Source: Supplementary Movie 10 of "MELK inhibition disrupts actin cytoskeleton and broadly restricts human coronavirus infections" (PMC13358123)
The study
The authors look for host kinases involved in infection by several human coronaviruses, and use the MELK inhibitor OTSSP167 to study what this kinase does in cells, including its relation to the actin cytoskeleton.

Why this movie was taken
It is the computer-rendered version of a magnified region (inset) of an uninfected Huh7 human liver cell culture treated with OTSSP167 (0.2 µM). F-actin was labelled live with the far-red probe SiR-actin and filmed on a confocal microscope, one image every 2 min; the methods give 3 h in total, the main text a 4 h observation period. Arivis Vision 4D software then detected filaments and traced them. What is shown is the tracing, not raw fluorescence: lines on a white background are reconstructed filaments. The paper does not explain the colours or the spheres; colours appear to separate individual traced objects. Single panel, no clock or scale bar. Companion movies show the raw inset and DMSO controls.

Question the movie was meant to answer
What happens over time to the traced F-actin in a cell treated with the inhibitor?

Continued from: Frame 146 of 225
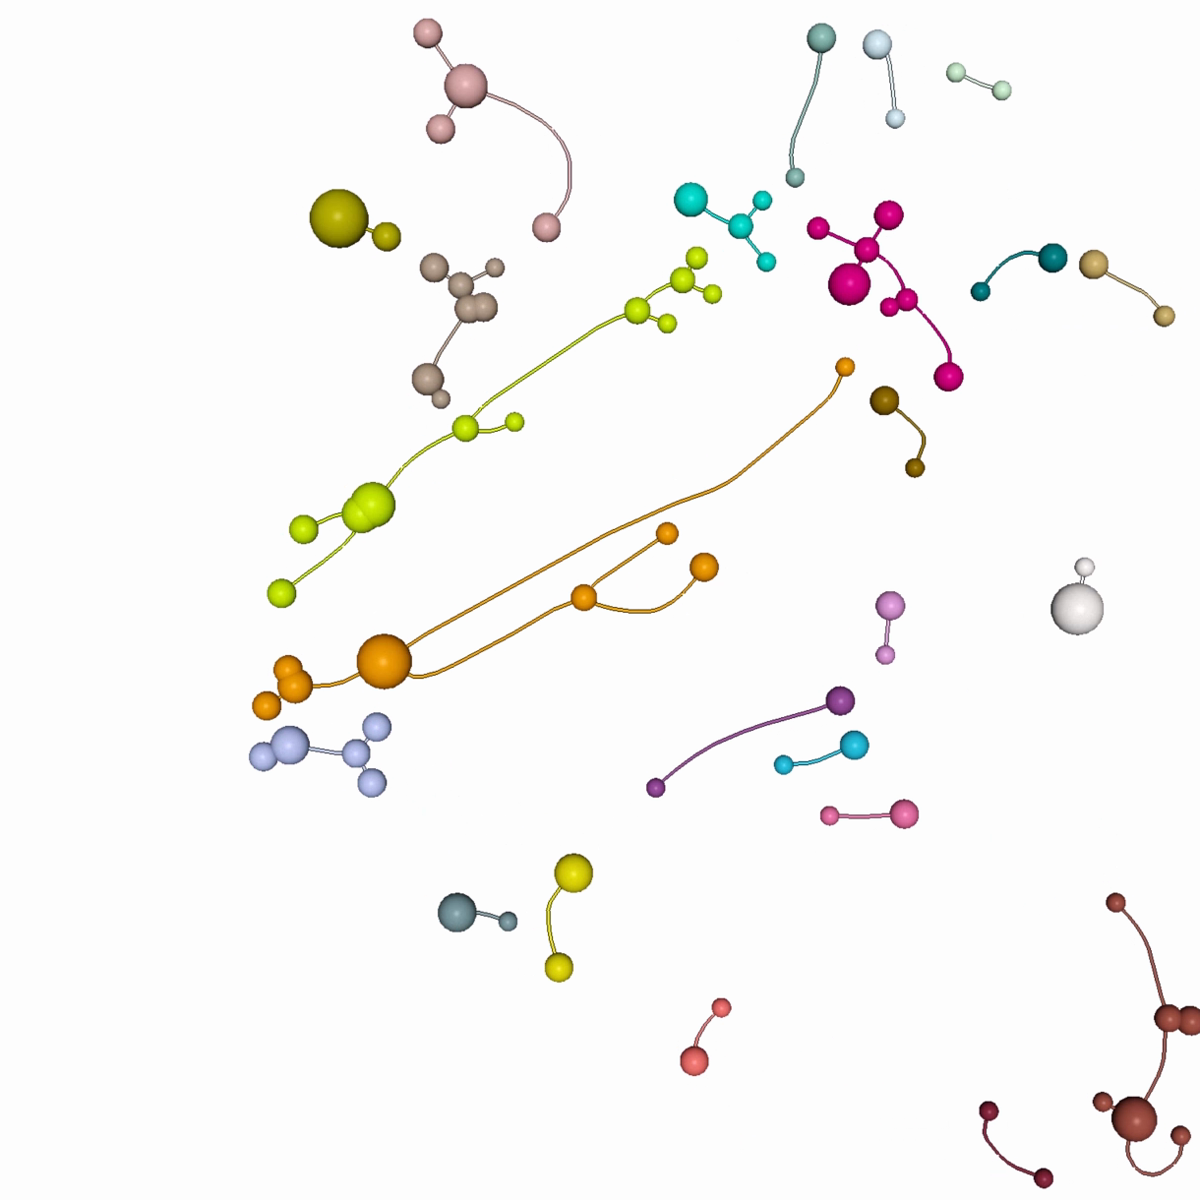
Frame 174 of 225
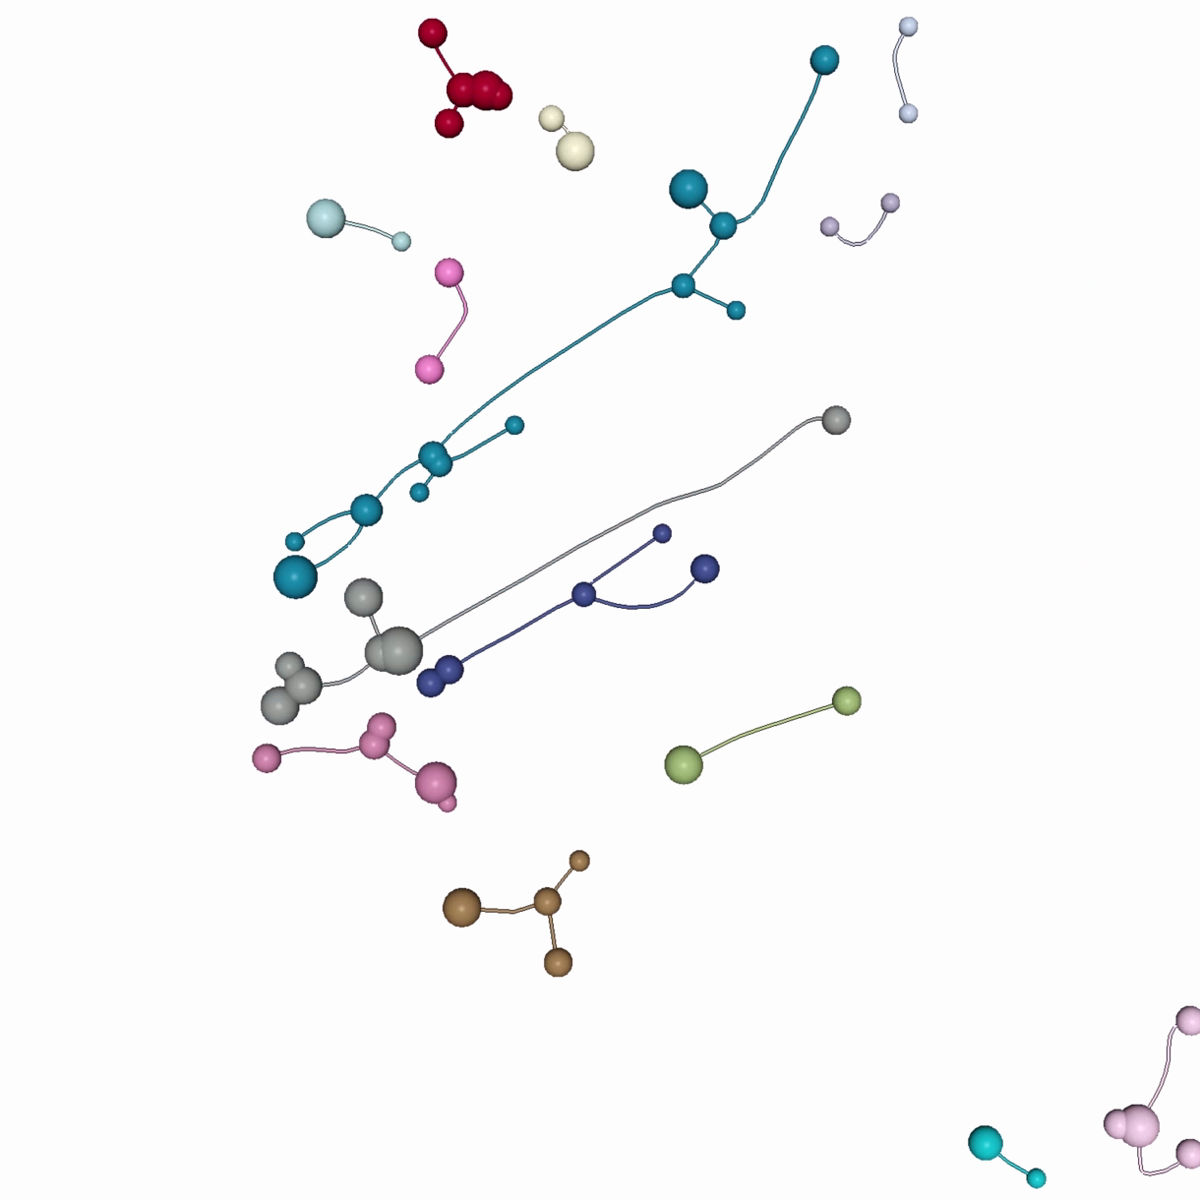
The traced central hub disappears while the left bundles keep their lines. The hub breaks into short pieces early and never reassembles as a junction, leaving only a small curved trace nearby; short fragments to its right and below thin out too. The hub's partial recovery was therefore short-lived. The raw companion, however, shows the hub patch, the upper left pair and the cell interior all dimming by about a fifth in this interval. The faint hub sinks below detection first and the brighter left bundles stay above it, so no selective disassembly is needed to explain the difference.

The lower left pair parts at its outer junction and stays parted there, yet the spur spans both members for most of the interval. This is the best evidence so far for a real cross-bridge. It lets go of the upper member briefly, then again at the end, leaving the two bundles unlinked but still parallel, so their alignment does not depend on a traced link.

The leading upper bundle loses inner reach, then rejoins the top strand, showing that long-range links can still return. The curved extension at the upper left, on the rim of the margin, has receded to a separate short piece. An OTSSP167 effect remains unproven.

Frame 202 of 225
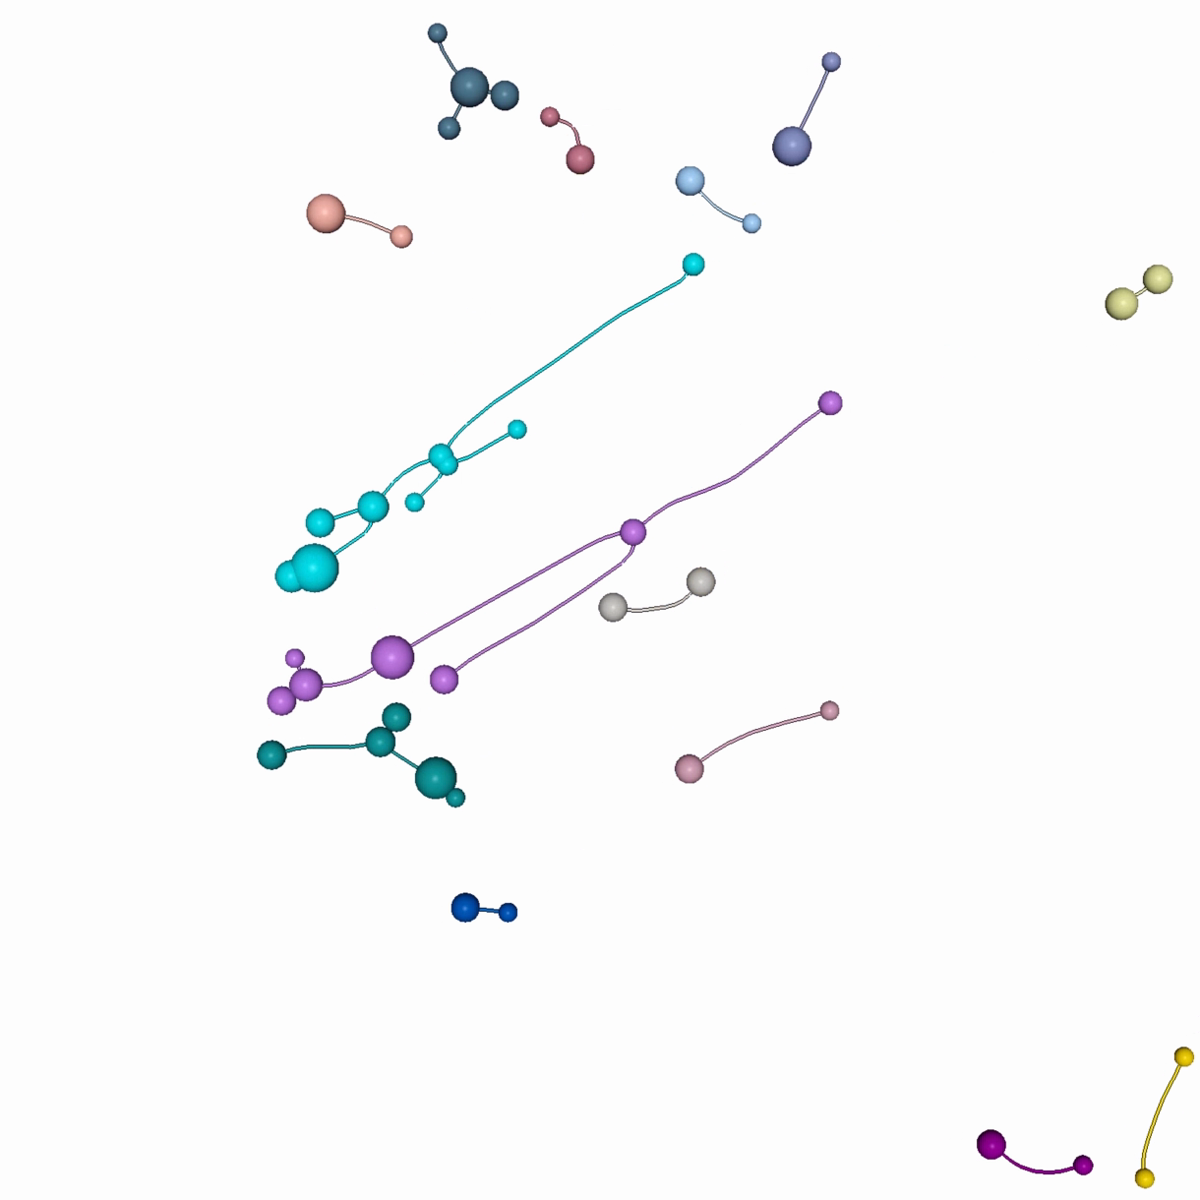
The lower left pair of actin bundles is joined again, now by a lasting inner link. The spur reconnects to the upper member early and stays connected, so the release in my last note was brief. By the end, the lower member runs smoothly through the spur into the upper one and loses its curved inner extension. The spur therefore looks less like a bridge thrown across two separate fibres than the lower bundle's own merging branch, probably held by cross-linkers. The outer junction stays open, while both outer ends barely move.

The leading upper bundle parts early from the top strand and does not regain it, reversing the recovery I reported. Its inner tip draws back, then recovers much of that length, suggesting a dim end.

At the former hub, the last curved trace is gone and no junction has reformed. Sparse traces elsewhere flicker too much to show continued loss. The raw companion still shows a faint patch of actin at the hub, dimming along with the left bundles and the cell interior. Prolonged absence of the hub beside persisting left bundles therefore fits general dimming of a cell whose brightest bundles stay detectable longest, and it does not establish an OTSSP167 effect.

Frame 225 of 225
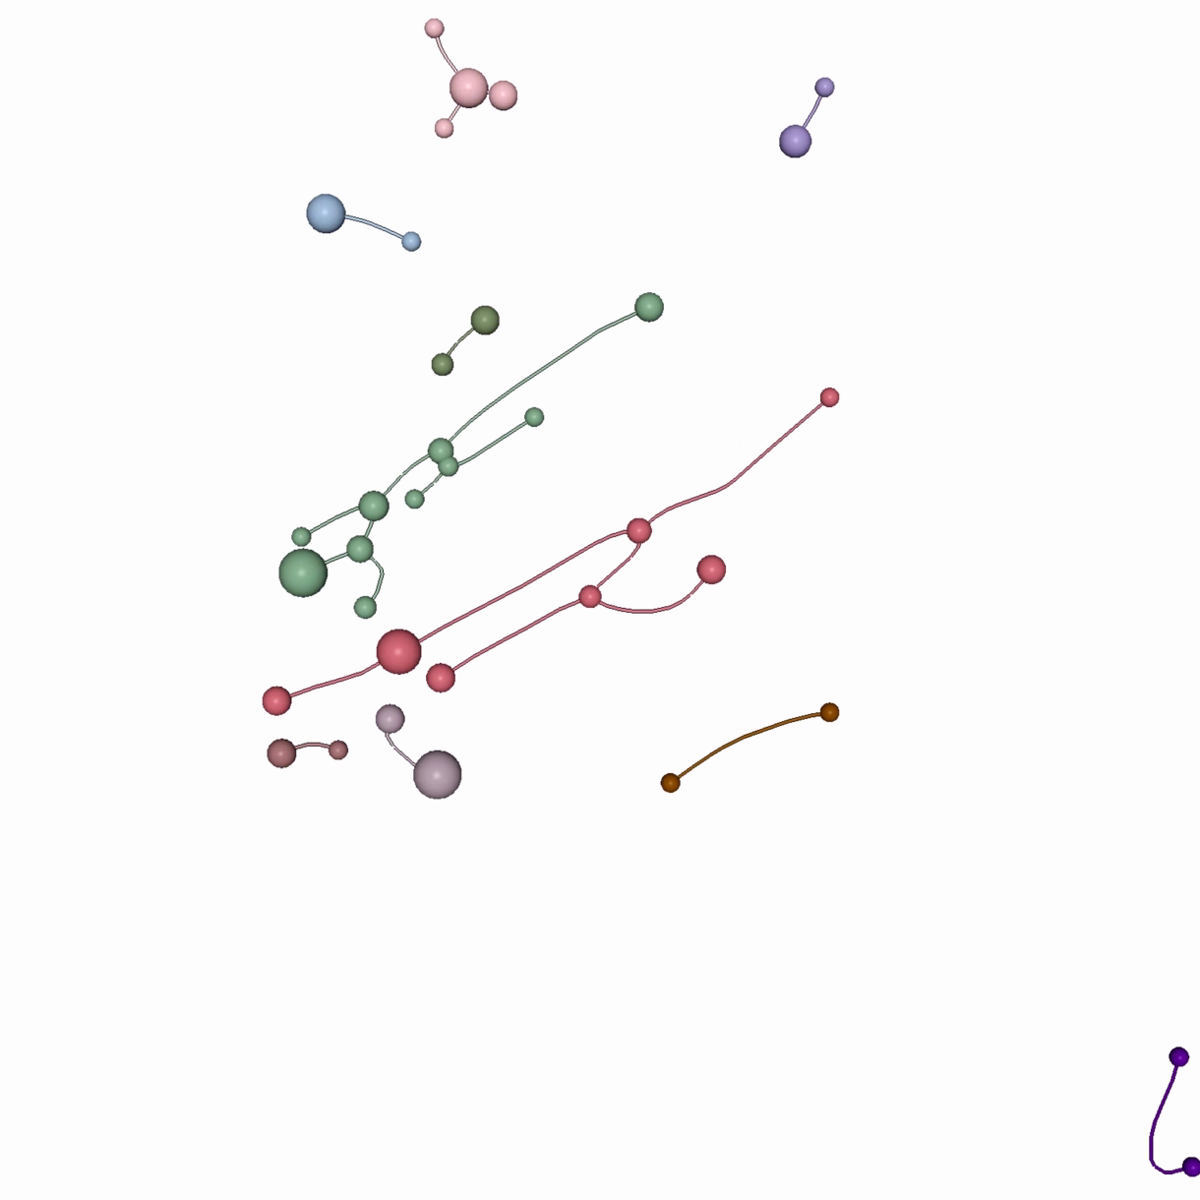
The lower left actin pair lets go and rejoins, so the inner link I called lasting was not. Its lower member switches repeatedly between two paths: at first it only merges into the upper bundle, then it also follows the curved inner extension, loses that extension again, and regains the fork. Later it follows only the extension, leaving at most a stub on the upper bundle, and by the end both arms are traced again. Repeated return to the same fork suggests that both links persist as dim actin, though cross-linker exchange could remake them.

The upper bundle keeps its course while its side branch drops out and returns, and a short branch appears near its outer end. Near the lower pair's outer ends, the branched cluster breaks into separate pieces and stays divided; it lies on the ragged cell margin in the raw companion. A short trace at the margin above the upper bundle is back for most of the interval, a return and not new actin.

The hub never reforms. Overall, central and right-hand actin was lost from the tracing while the left bundles endured. The right-hand bundles and the bright column faded first, before the field as a whole dimmed; the late losses accompany dimming shared by neighbouring cells, so bleaching or another general loss of signal could explain them, and an OTSSP167 effect is not isolated.

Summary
Actin filaments, probably bundled by cross-linkers and tensioned by myosin II, form long fibres joined by weaker links, while turnover and severing remodel both. The movie spans about 3 h: its 225 frames contain 90 distinct images, and the whole-field companion's clock gives 2 min per image.

At frame 5 (4 min), long bundles fan out on both sides of a dense central sheaf, traced as a branched web. By frame 33 (26 min) the sheaf has gathered into a narrow column and its base has risen, pulling the inner ends of the left bundles with it. By frame 71 (56 min) the long right-hand bundles had been lost from the tracing, despite a brief return; one was still faint in the raw companion. From about frame 76 to 96 (60-76 min) the bright column dimmed sharply. Through frames 76-124 the traced hub repeatedly lost and regained links to two left bundle pairs. It partly re-formed near frame 146 but was gone by frame 174 (about 2.3 h). At frame 225 both pairs remain, the upper one shortened, and the lowest bundle keeps only an inner segment. Outer ends moved inward by about 8% of the field, mostly in the first 50 min and together with the cell edge, so whole-cell movement or drift is likelier than release.

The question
The traced F-actin becomes sparser, less connected and lopsided. Total traced length falls by about 70%, nearly continuously apart from a plateau at 30-80 min. Links return repeatedly, and two left pairs survive.

Neither DMSO inset behaves this way: traced length about triples in one, and in the other falls by about 40% before partly recovering. Sustained decline is thus particular to the treated inset, although large swings occur without drug and each inset is a single region. Junction switching is not distinctive: connectedness jumps from image to image about as much in DMSO (mean change 5-7% of traced length, against 7%). After about 70-80 min all three treated cells measured lose roughly half their brightness or more by the end, so late trace loss may reflect bleaching, focus or general loss of label or F-actin. The earlier compaction, fading of right-hand bundles and retraction of the cell edge precede that dimming and are the stronger evidence of reorganisation. Even these cannot be assigned to MELK, because OTSSP167 also inhibits other kinases (PMC4833387).

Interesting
Compaction precedes loss. Arcs in other cells fuse into thicker contractile bundles (PMC4714978), so contraction may gather central actin before it is dismantled. Confidence is high for the compaction, low for its cause. Imaging myosin light chain phosphorylation, with blebbistatin added, would test it.

More traced objects need not mean fragmentation. Separate objects number roughly 15, 19, 21, 24 and 10 at frames 5, 76, 96, 134 and 225. The early rise comes mostly from short traces on round spots and the retracting margin; counts among the bundles change little, from about 8 to 6 and then 9 to 10. Classifying traces against raw images would settle it.

Two left pairs outlast the rest. They were among the brightest structures, near display saturation, so they would stay detectable longest; stronger adhesion or cross-linking may also protect them. Paxillin and α-actinin imaging with unsaturated exposure would help.

Links often return along the same paths, and faint actin is visible in the raw companion at the hub when its trace is broken. Confidence is fairly high that many gaps are detection effects, low that old actin templates new. FRAP with a different actin label could separate them.

